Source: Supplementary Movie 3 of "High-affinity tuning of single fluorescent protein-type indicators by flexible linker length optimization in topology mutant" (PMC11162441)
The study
The authors engineer single-fluorescent-protein indicators, mainly for calcium, and test them in purified form, in mammalian cells and in the social amoeba Dictyostelium discoideum. Starved Dictyostelium cells make and secrete cAMP, which acts as a chemoattractant and stimulates neighbouring cells as they aggregate.

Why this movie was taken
To image three intracellular second messengers at once in the same population. Axenic Ax2-strain cells express BGECO-nano (blue indicator, Ca2+), Green cGull (green, cGMP) and R-FlincA (red, cAMP); each sensor is brighter when its messenger rises. Cells are on non-nutrient agar, with no stimulus added during filming mentioned, imaged by confocal microscopy (10x objective). Layout: top left Ca2+ (shown in cyan), top right cGMP (green), bottom left cAMP (red), bottom right merge, where Ca2+ looks blue. The printed clock runs from 00:00 to 17:45, apparently min:s, which gives about 15 s per frame over 72 frames. Scale bar 100 µm.

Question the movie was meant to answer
How do the three signals change over time and across the cell population, and how do they relate to one another in timing and position?

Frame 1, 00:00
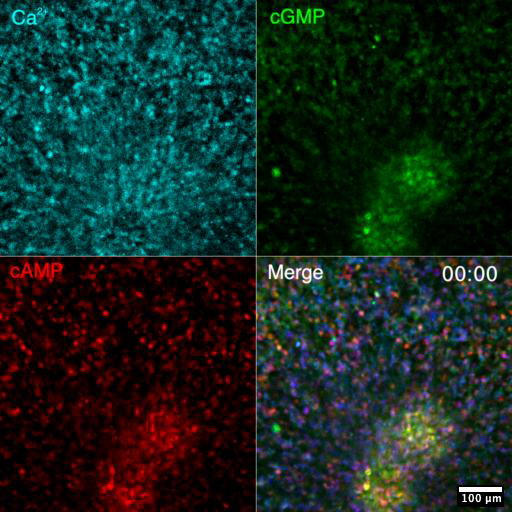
The system is a lawn of starved Dictyostelium amoebae that coordinate by relaying cAMP. From other work, extracellular cAMP binds the receptor cAR1, whose G-protein signalling activates the adenylyl cyclase ACA. The cell makes cAMP and secretes some of it to excite its neighbours, then adapts while phosphodiesterases clear the signal, so pulses travel as waves about 6 min apart (PMC11988041). The same receptor triggers a brief guanylyl cyclase response, with cGMP promoting myosin II activity for chemotaxis, and a Ca²⁺ rise that requires IplA (PMC9300675). The three sensors report these messengers inside cells, so R-FlincA shows the cAMP response, not the secreted attractant itself. The movie can test whether the three rise together, in what order, and in which cells.

At the start, the population is already active without an added stimulus: a curved band of cells, roughly 300 µm long, has raised cGMP and cAMP in two lobes about 170 µm apart, perhaps two groups that fired nearly together. Ca²⁺ is also higher in this band than in nearby cells, but the step is small against the bright, speckled resting signal and easy to miss. The band is probably part of a relay wave, but crowded cells at a forming aggregate could also look brighter; only movement or fading will distinguish these. Scattered bright cells may reflect uneven sensor expression.

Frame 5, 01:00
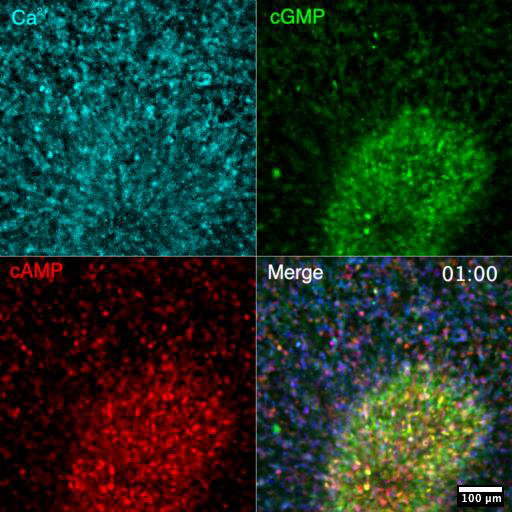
The cells are relaying an excitation outward. Over one minute the raised-cGMP and raised-cAMP band widens into a broad oval, its upper and side margins advancing roughly 70-90 µm. Amoebae usually crawl only about 10 µm per minute, and the pair of very bright cells barely moves as the response spreads past them, so newly stimulated cells are joining. This favours a relay wave over crowding as the cause of the bright band.

The responses are also separating in time. By 01:00 cGMP has begun to fall in the lower interior, near the bright pair, while cAMP stays high there, and the merge shows a cGMP-rich rim around a cAMP-rich core. The guanylyl cyclase response is probably faster and already adapting, with cGMP being degraded, while ACA-made cAMP builds later and lasts longer.

Ca²⁺ is the briefest of the three. Relative to each region's own resting level, it has become a narrow ring at the margin, with the interior already slightly below rest while cGMP and cAMP are still high there. Cells at the edge are probably opening an IplA-dependent Ca²⁺ influx that shuts within a minute, before guanylyl cyclase and ACA reach their peaks.

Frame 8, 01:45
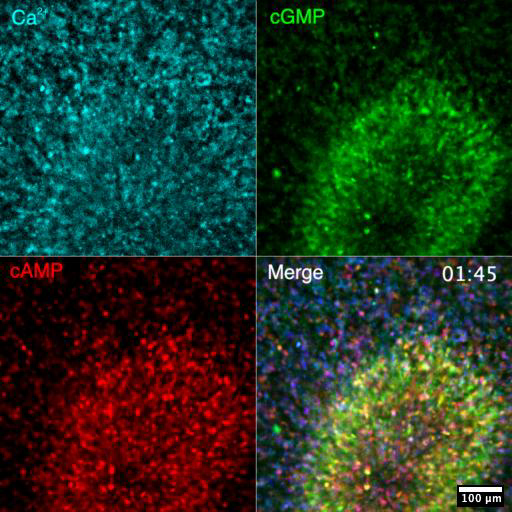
The wave keeps spreading outward, and the cells behind it are now leaving the cGMP phase. The cGMP front advances another 60-70 µm or so in 45 s, while the low-cGMP core enlarges until the band looks like a broad ring open toward the field's edge. The bright pair stays put, so the ring is a travelling response; cells at its inner edge are probably adapting, with guanylyl cyclase switching off and phosphodiesterases clearing cGMP.

cAMP spreads over nearly the same outer area but persists across much more of the interior, strengthening the case that it outlasts cGMP. It too is beginning to fall near the bright pair, where cGMP fell first. That sequence fits a longer ACA response, though slower R-FlincA reporting could contribute. The two leading edges nearly coincide; R-FlincA also binds cGMP weakly (PMC5789972), so some of the shared onset could be cross-response.

Ca²⁺ travels as a thin band on the outermost edge of the cGMP ring, and most cells inside have already dropped to or just below their resting level. The Ca²⁺ response is therefore peaking in cells that are only starting to accumulate cGMP and cAMP.

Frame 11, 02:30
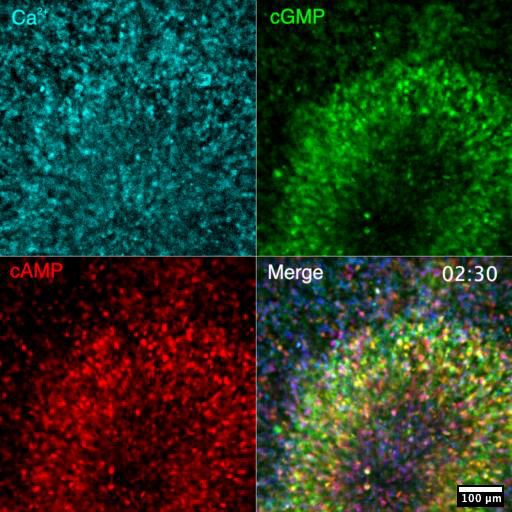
Each cell's cAMP response is now ending too, so the relay wave is becoming a ring in both messengers. The cGMP front recruits another 45-70 µm of cells while the low-cGMP core widens behind it. The raised zone is roughly 150 µm deep and moves at about 60-90 µm/min, so each cell probably holds cGMP up for around two minutes. That is longer than the sub-minute response to a sudden cAMP dose in other work, perhaps because a passing wave raises the stimulus gradually.

cAMP has fallen through a broader area around the stationary bright pair, but its core remains smaller and shallower than the cGMP core. This supports the earlier order of decline and suggests ACA is adapting while phosphodiesterase activity and secretion lower cell cAMP.

Ca²⁺ keeps to a far thinner band at the front: it is up for only about 45-50 s in each region and is already back at or below rest where cGMP peaks.

Ahead of the ring, a separate patch of cells begins raising Ca²⁺, cGMP and cAMP from about 02:00-02:15, near the field's edge and apart from the main front. It could be early recruitment, a second small source or another wave.

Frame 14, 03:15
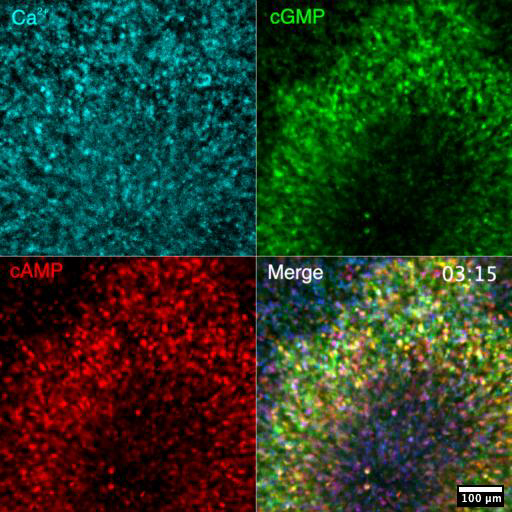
The relay wave is recruiting the cells ahead of it while those behind recover. The patch ahead of the ring brightens in cGMP and cAMP until it joins the raised zone, which now reaches the field's edge. The patch acts as a small second centre: its middle, about 50 µm inside the field, responds first, and cells on every side of it, including those toward the field's edge, follow about 20 s or more later, until its spread meets the main front. A wave arriving from outside would have lit the edge first. These cells may be denser or more excitable, and secreted cAMP running ahead of the main front may have set them off. Elsewhere the main front advances roughly 55-60 µm.

Behind the front, the low-cGMP core deepens and extends along one flank. The cAMP core also grows, narrowing the difference between the two, as expected if cells leave the cGMP phase first and the cAMP phase soon after. Cells around the core appear as radial streaks, and those near the front shift inward by about 2 µm/min on average while others barely move, so the wave probably drives a short chemotactic step.

Ca²⁺ marks the front on the flank and briefly rings the patch, whose centre falls first, and it lies below rest on the recovering side.

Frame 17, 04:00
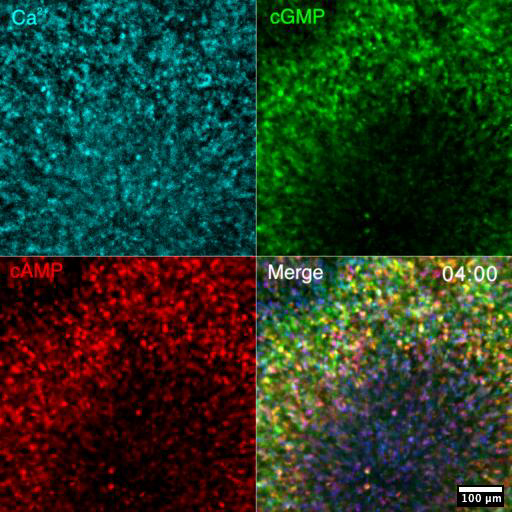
The relay wave is moving on as a pulse, with its front and back now keeping similar pace. Cells in the still-quiet corner ahead raise cGMP and cAMP as the front advances roughly 55-65 µm in 45 s, close to its earlier pace. Behind it, the low-cGMP core expands by a similar distance, so each newly recruited cell probably runs through much the same rise and adaptation.

The cAMP core follows, leaving a cAMP-rich inner margin behind the cGMP-richer outer cells. Some cells at the leading edge also look cGMP-rich, but the rises of the two messengers coincide within the 15 s sampling, so this more likely reflects sensor sensitivity or expression than an earlier cGMP onset.

No new response starts around the bright pair, consistent with refractory cells or simply no fresh cAMP pulse. The core's increasingly Ca²⁺-weighted look in the merge mainly reflects loss of the other two signals. Ca²⁺ itself is raised only in the newly recruited cells toward the far corner and along the edge, while the flank just behind them sits slightly below rest and the centre is back near it.

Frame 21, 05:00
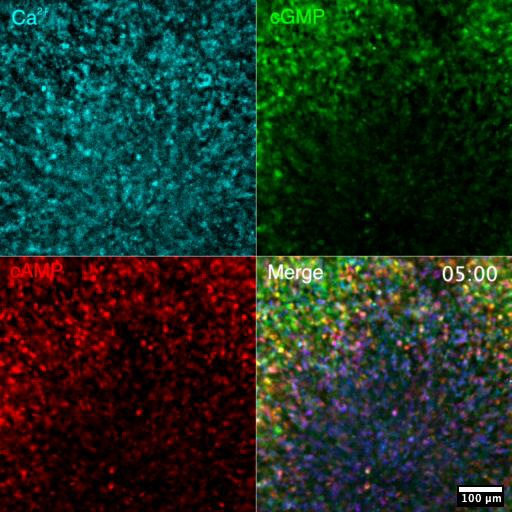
The relay wave is now leaving this field, and recovery dominates over recruitment. The last quiet corner ahead of the front raises cGMP and cAMP, leaving few unstimulated cells in view. Behind it, the flank cells that carried strong cGMP at 04:00 have mostly lost it, so the low-cGMP zone reaches almost to the field's edge and the raised band breaks into separate patches. That uneven decline probably reflects differences in when and how strongly cells were stimulated, or in sensor expression.

cAMP falls too, but many cells between the recovered core and the outer patches keep cAMP after losing cGMP, giving further support for a longer cAMP response.

No new wave has started in the core after five minutes. The cells may still be regaining sensitivity, or simply await the next pulse. The Ca²⁺ response leaves the field first: it peaks in the last corner at about 04:30, ahead of cGMP there, and fades by 05:00. Most of the bright, speckled Ca²⁺ pattern that remains is resting signal.

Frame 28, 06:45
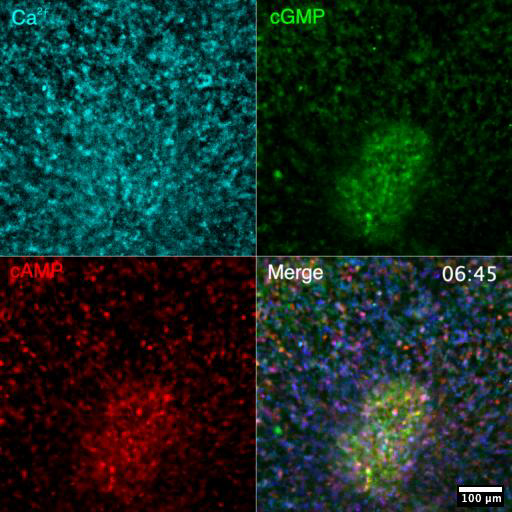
The population fires a second pulse from the same core, so this region has recovered from adaptation and probably acts as a pacemaker centre. A wave entering from outside is unlikely, because the response begins inside the field. While the outer cells lose most of their cGMP and much of their cAMP, both messengers rise from about 05:45 at two spots some 130 µm apart, one close to the bright pair and one farther toward the field's middle. The first wave also showed two lobes. The two responses merge into an elongated patch about 290 by 160 µm by 06:45, its edge recently advancing at roughly 80-90 µm/min. The core's cGMP peaks are 6 min apart, similar to cAMP oscillations in other work (PMC11988041).

cGMP and cAMP rise together within the 15 s sampling, so their difference remains clearest in the declines. The core had been quiet for several minutes, time for cAR1 signalling to regain sensitivity and phosphodiesterases to clear extracellular cAMP. Ca²⁺ climbs at the same two spots from about 05:45 and peaks near 06:15 at the one by the pair, about 30 s before cGMP there; by 06:45 it is falling inside the patch while its margin rises.

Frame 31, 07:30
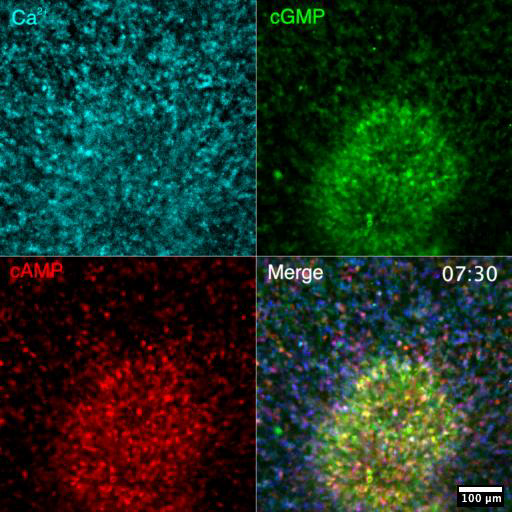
The pacemaker region's second pulse has become a self-propagating relay wave. Newly stimulated cells raise cGMP and cAMP on every side, and the margin advances roughly 65-75 µm in 45 s, close to the first wave's pace. The bright pair again stays put, so the excitation is travelling rather than the cells.

cGMP first strengthens across the whole patch, then by 07:30 starts to thin near the pair and in the upper interior, the two places that fired first, while the rim stays bright. cAMP keeps rising and fills the interior, turning the core cAMP-weighted in the merge. This repeats the first wave's sequence, as expected if guanylyl cyclase adapts while ACA-made cAMP is still accumulating.

Ca²⁺ has already finished in the interior. It opens into a closed ring by about 07:00, following the patch's two-lobed outline, and by 07:30 the cells inside lie slightly below rest while their cGMP and cAMP are near their highest. The Ca²⁺ wave therefore recurs with each pulse, runs at the leading edge and ends well before the other two.

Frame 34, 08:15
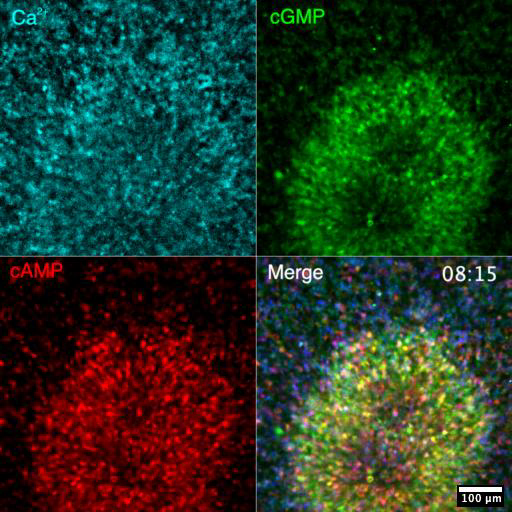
The second pulse is now a ring-shaped relay wave: cells at its rim are being stimulated while those inside end their cGMP response. The cGMP front advances roughly 60 µm in 45 s, and its raised rim is about 120-150 µm deep, giving about two minutes of raised cGMP per cell, as in the first wave.

Recovery begins in two places. cGMP falls first around the stationary bright pair and in a second patch in the upper interior, with a bridge of still-raised cells between them. These match the two spots where the pulse began, so the cells that fired first are probably the first to adapt.

cAMP still fills most of the interior and is only starting to thin in these two areas, so its decline again lags cGMP's. Cells around the pair form radial streaks, and cells near the front shift inward by about 2 µm/min on average, a small step toward the source that fits chemotaxis.

Ca²⁺ keeps to a thin ring at the outer edge of the cGMP rim, with the interior below its resting level, so it peaks before cGMP in the newly recruited cells.

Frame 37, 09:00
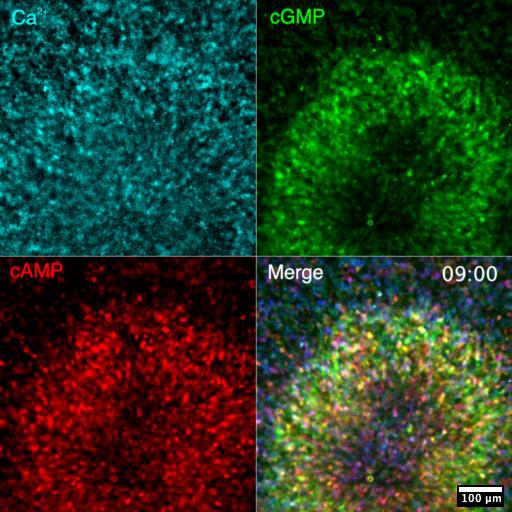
Recovery now unites the centre of the second pulse. The bridge of cells that still held cGMP between the two recovering patches loses most of it by about 08:45, leaving one low-cGMP core with a few bright cells, perhaps those with more sensor or slower adaptation. Because the two patches also fired first, the bridge cells were probably stimulated later and so recover later.

cAMP now thins in the same places, around the stationary pair and in the upper interior, as cGMP did shortly before. Region by region, cAMP reaches half its peak about 30 s after cGMP does, consistent with ACA shutting down after guanylyl cyclase, or partly with slower R-FlincA reporting.

At the rim, both messengers spread together another 55-65 µm, so relay continues outward. The recovering cells behind do not refire, as expected if they are refractory, which would keep the wave one-way. Ca²⁺ leads as a narrow ring at the rim; behind it the signal dips below rest and in the middle is already returning toward rest while cGMP and cAMP are still falling.

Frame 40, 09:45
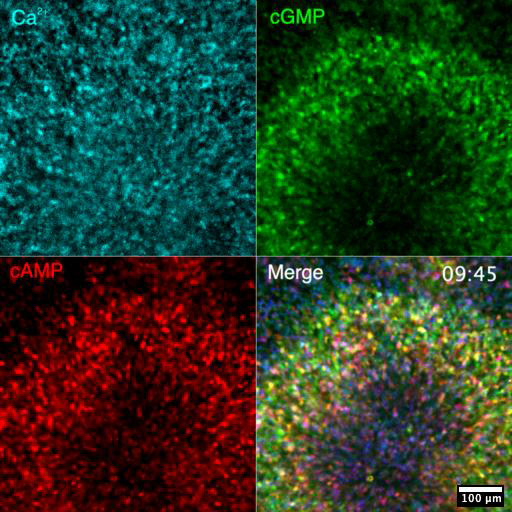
The second pulse is now in steady outward relay, with recovery keeping pace behind recruitment. The cGMP front advances about 60 µm in 45 s and the edge of the low-cGMP core follows, so newly recruited cells are probably repeating the same rise and adaptation as those before them. cAMP follows: its dim core deepens and widens around the stationary pair, while many cells just outside the cGMP-poor core still hold cAMP.

Ahead of the ring, cells near the field's edge begin raising both messengers by about 09:15-09:30, separated from the main front by dimmer cells, and their Ca²⁺ rises with them. This is the same place, within about 25 µm, that responded ahead of the first wave, and again its centre inside the field lights before the cells nearer the edge. The recurrence suggests a lasting local feature, perhaps denser or more excitable cells that secreted cAMP can set off early.

Recovering cells look more radially streaked, and cells at the front continue to shift inward by about 2 µm/min on average, so they are probably stepping toward the centre as the wave reaches them. Ca²⁺ again forms a thin band along the leading edge, in cells just starting to raise cGMP.

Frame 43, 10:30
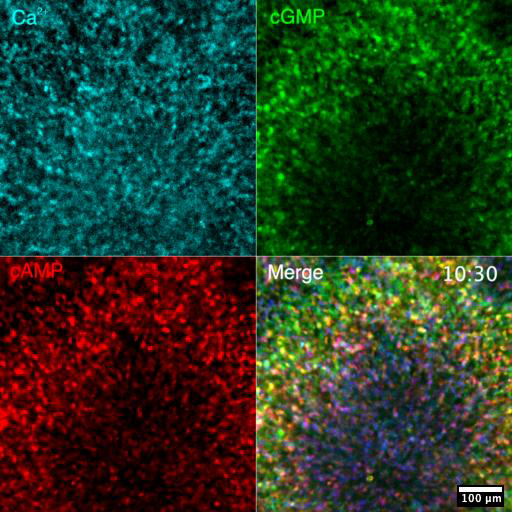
The second wave is recruiting almost all of the remaining quiet cells ahead of it while a much larger territory recovers behind. Cells in the gap between the ring and the patch near the field's edge raise cGMP and cAMP over about 30 s, joining the two into one active zone by 10:30. The patch also spreads sideways from its own centre before the merger, so it probably fires as a small secondary source, as in the first wave, rather than being a wave that enters from outside.

Behind the front, the low-cGMP core expands very roughly 50 µm and one lower flank loses most of its signal, so recovery is uneven around the ring. cAMP falls there too, but cells along the inner margin stay cAMP-weighted after their cGMP drops, keeping the order of decline seen before. The core has not refired; its cells may still be refractory or awaiting the next pacemaker pulse. Ca²⁺ rises briefly in the newly recruited outer cells, strongest between the front and the patch around 09:45-10:15, and by 10:30 is confined to the last corners.

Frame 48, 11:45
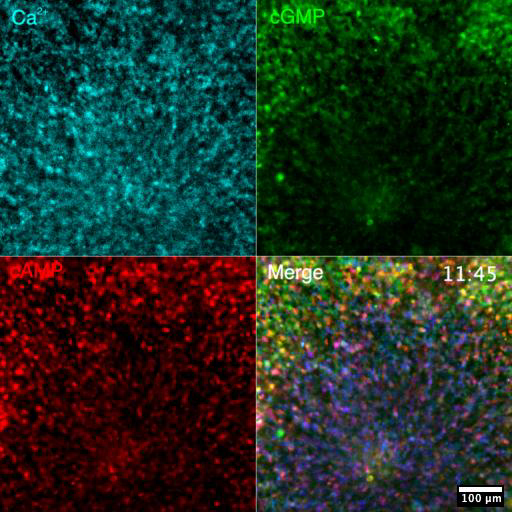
The pacemaker region starts a third pulse while the outermost cells are still responding to the second. Beside the stationary bright pair, cGMP and cAMP begin to rise around 11:15-11:30 and form a faint glow roughly 100-120 µm across by 11:45. The second pulse reached the same strength here 5 min 45 s earlier, close to the previous interval. Firing again at the same place strengthens the case for a local oscillator, whose cells have regained sensitivity first because they adapted first. This time only the spot near the pair fires; the second spot that started the earlier pulse stays quiet.

Farther out, the last quiet corner raises cGMP, as at 05:00, while most of the ring loses it. cAMP declines more patchily, persisting at the outer margin. Radially streaked cells now converge on the firing site, and cells shifted inward as the second wave passed them, consistent with an aggregation centre.

Ca²⁺ rises at the firing spot from about 11:15-11:30 and is clear by 11:45. It begins about as early as cGMP and climbs faster. It has meanwhile fallen again in most outer cells that still hold cGMP.

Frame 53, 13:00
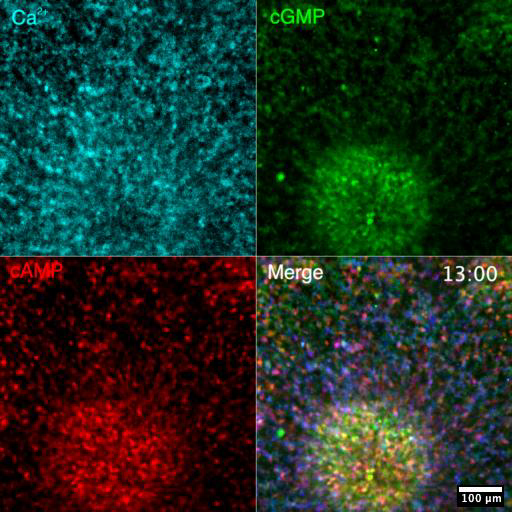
The pacemaker region's third pulse has become a relay wave, with cells joining on every visible side of the firing site. The cGMP zone grows from roughly 130 µm across at 12:00 to about 260-270 µm at 13:00, so its edge advances about 70-90 µm/min, and the bright pair stays put inside it. This response spreads as a nearly circular disc from one focus, unlike the second pulse's oval, because only one of the two earlier firing spots started it; the other is recruited later by the wave.

cAMP rises over nearly the same area and fills the interior. cGMP is at most starting to thin beside the pair, so guanylyl cyclase adaptation is only just becoming visible.

Ca²⁺ fills the small disc at 12:00-12:15, then falls at the centre from 12:30 and forms a clear ring by 12:45-13:00, with the centre below rest while the other two remain high. Seen again in this third pulse, the order is plain: Ca²⁺ reaches half its rise about 20 s before cGMP near the centre, peaks about 30 s before it, and ends first.

The outermost cells finish their cGMP response to the second pulse, though some still hold cAMP.

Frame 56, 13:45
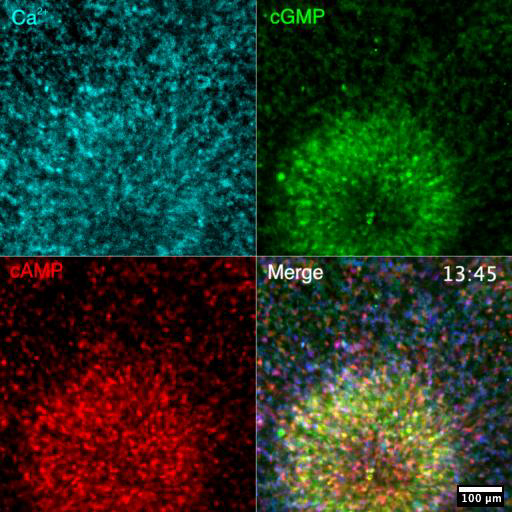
The third pulse turns from a filled disc into a ring as its founding cells end their cGMP response. The response zone widens from about 270 to 400 µm, its edge advancing roughly 65-75 µm in 45 s, so relay is at least as fast as in earlier waves. Around the bright pair, cGMP begins to thin by about 13:15 and forms a clear low core by 13:45, about two minutes after this site fired, which repeats the earlier response duration. Recovery now spreads from one focus rather than two patches, as expected when a single spot started the pulse.

cAMP spreads with the front yet still fills this core, so its decline again lags. Elongated cells point toward the core, and cells near the front shift inward by about 2 µm/min on average, consistent with a chemotactic step.

Ca²⁺ runs as a ring along the leading edge, with a dim centre around the pair. Each region holds Ca²⁺ up for only about 50 s, so it has ended where cGMP is still high.

Far from the centre, the last cells lose their cGMP from the second pulse.

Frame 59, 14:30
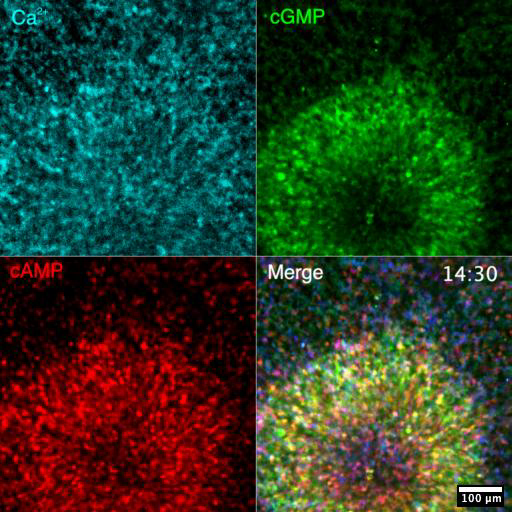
The third pulse is now a mature relay ring, with recruitment at its outer edge and recovery spreading from the pacemaker site. Newly stimulated cells raise cGMP and cAMP as the front advances roughly 60-75 µm in 45 s, about the pace it had before, and it now reaches the field's edge on one side. The low-cGMP core around the stationary bright pair widens to very roughly 190 µm. The raised rim is about 140-190 µm deep, so each cell again holds cGMP for around two minutes.

cAMP starts to thin around the pair by 14:15-14:30, as cGMP did shortly before. Near the centre it reaches half its peak roughly 40 s after cGMP, slightly longer than in the second wave, supporting a reproducible order of decline, though slower R-FlincA reporting remains possible.

No separate early patch has appeared ahead of this ring; in the second wave one came only about three and a half minutes after firing, so it is too soon to judge.

Ca²⁺ stays a narrow band at the outer edge of the cGMP rim; around the pair it is climbing back from its dip toward rest.

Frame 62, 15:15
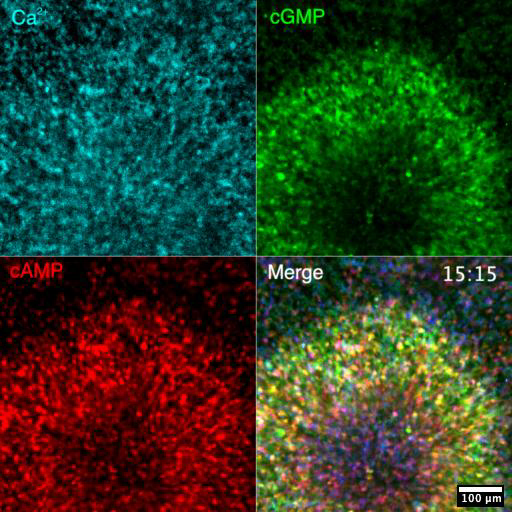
The third pulse keeps relaying outward as a ring while recovery takes over its centre. Newly stimulated cells raise cGMP and cAMP together as the front advances very roughly 60-65 µm in 45 s, near its earlier pace. Behind it, the low-cGMP core grows unevenly, by perhaps 80 µm on the side facing the quiet cells but little on one flank, so cells probably differ in stimulus strength or adaptation.

cAMP now falls across a widening area around the stationary bright pair, while cells along the core's inner margin stay cAMP-weighted after losing cGMP, again matching the order of decline.

No separate patch lights ahead of the front about 3 min 45 s after firing, when one had appeared in the second wave; the cells ahead get dimmer instead. This weakens the idea of a lasting early-responding feature, unless the front has already overtaken it.

Ca²⁺ is raised in a thin band along the advancing front, where cGMP and cAMP are still climbing, and the centre has returned to rest.

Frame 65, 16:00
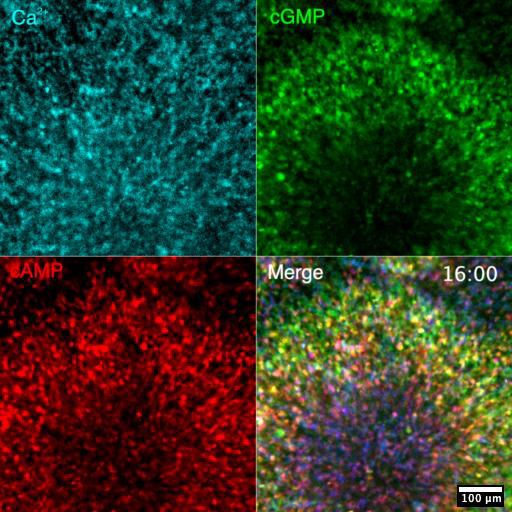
Cells ahead of the third pulse's ring now respond before the main front reaches them. At the field's edge, a patch raises Ca²⁺, cGMP and cAMP by about 15:30 and its cGMP and cAMP brighten through 16:00, about four minutes after firing, still partly separated from the ring by dimmer cells. An early response ahead of the front thus recurs in all three waves, but this one lies some 70-80 µm from the earlier patch and is first seen at the very edge of the field. It could be a shifted secondary source among dense or excitable cells, or a wave arriving from just outside.

The main front advances about 70-75 µm, close to its earlier pace. Behind it, the flank that had lagged in recovery loses much of its cGMP, making the low-cGMP core more even, while many cells there keep cAMP, again matching the order of decline. cAMP also thins further around the pair.

Ca²⁺ rises briefly along the front and in the patch and is falling in the cells behind that still hold cGMP.

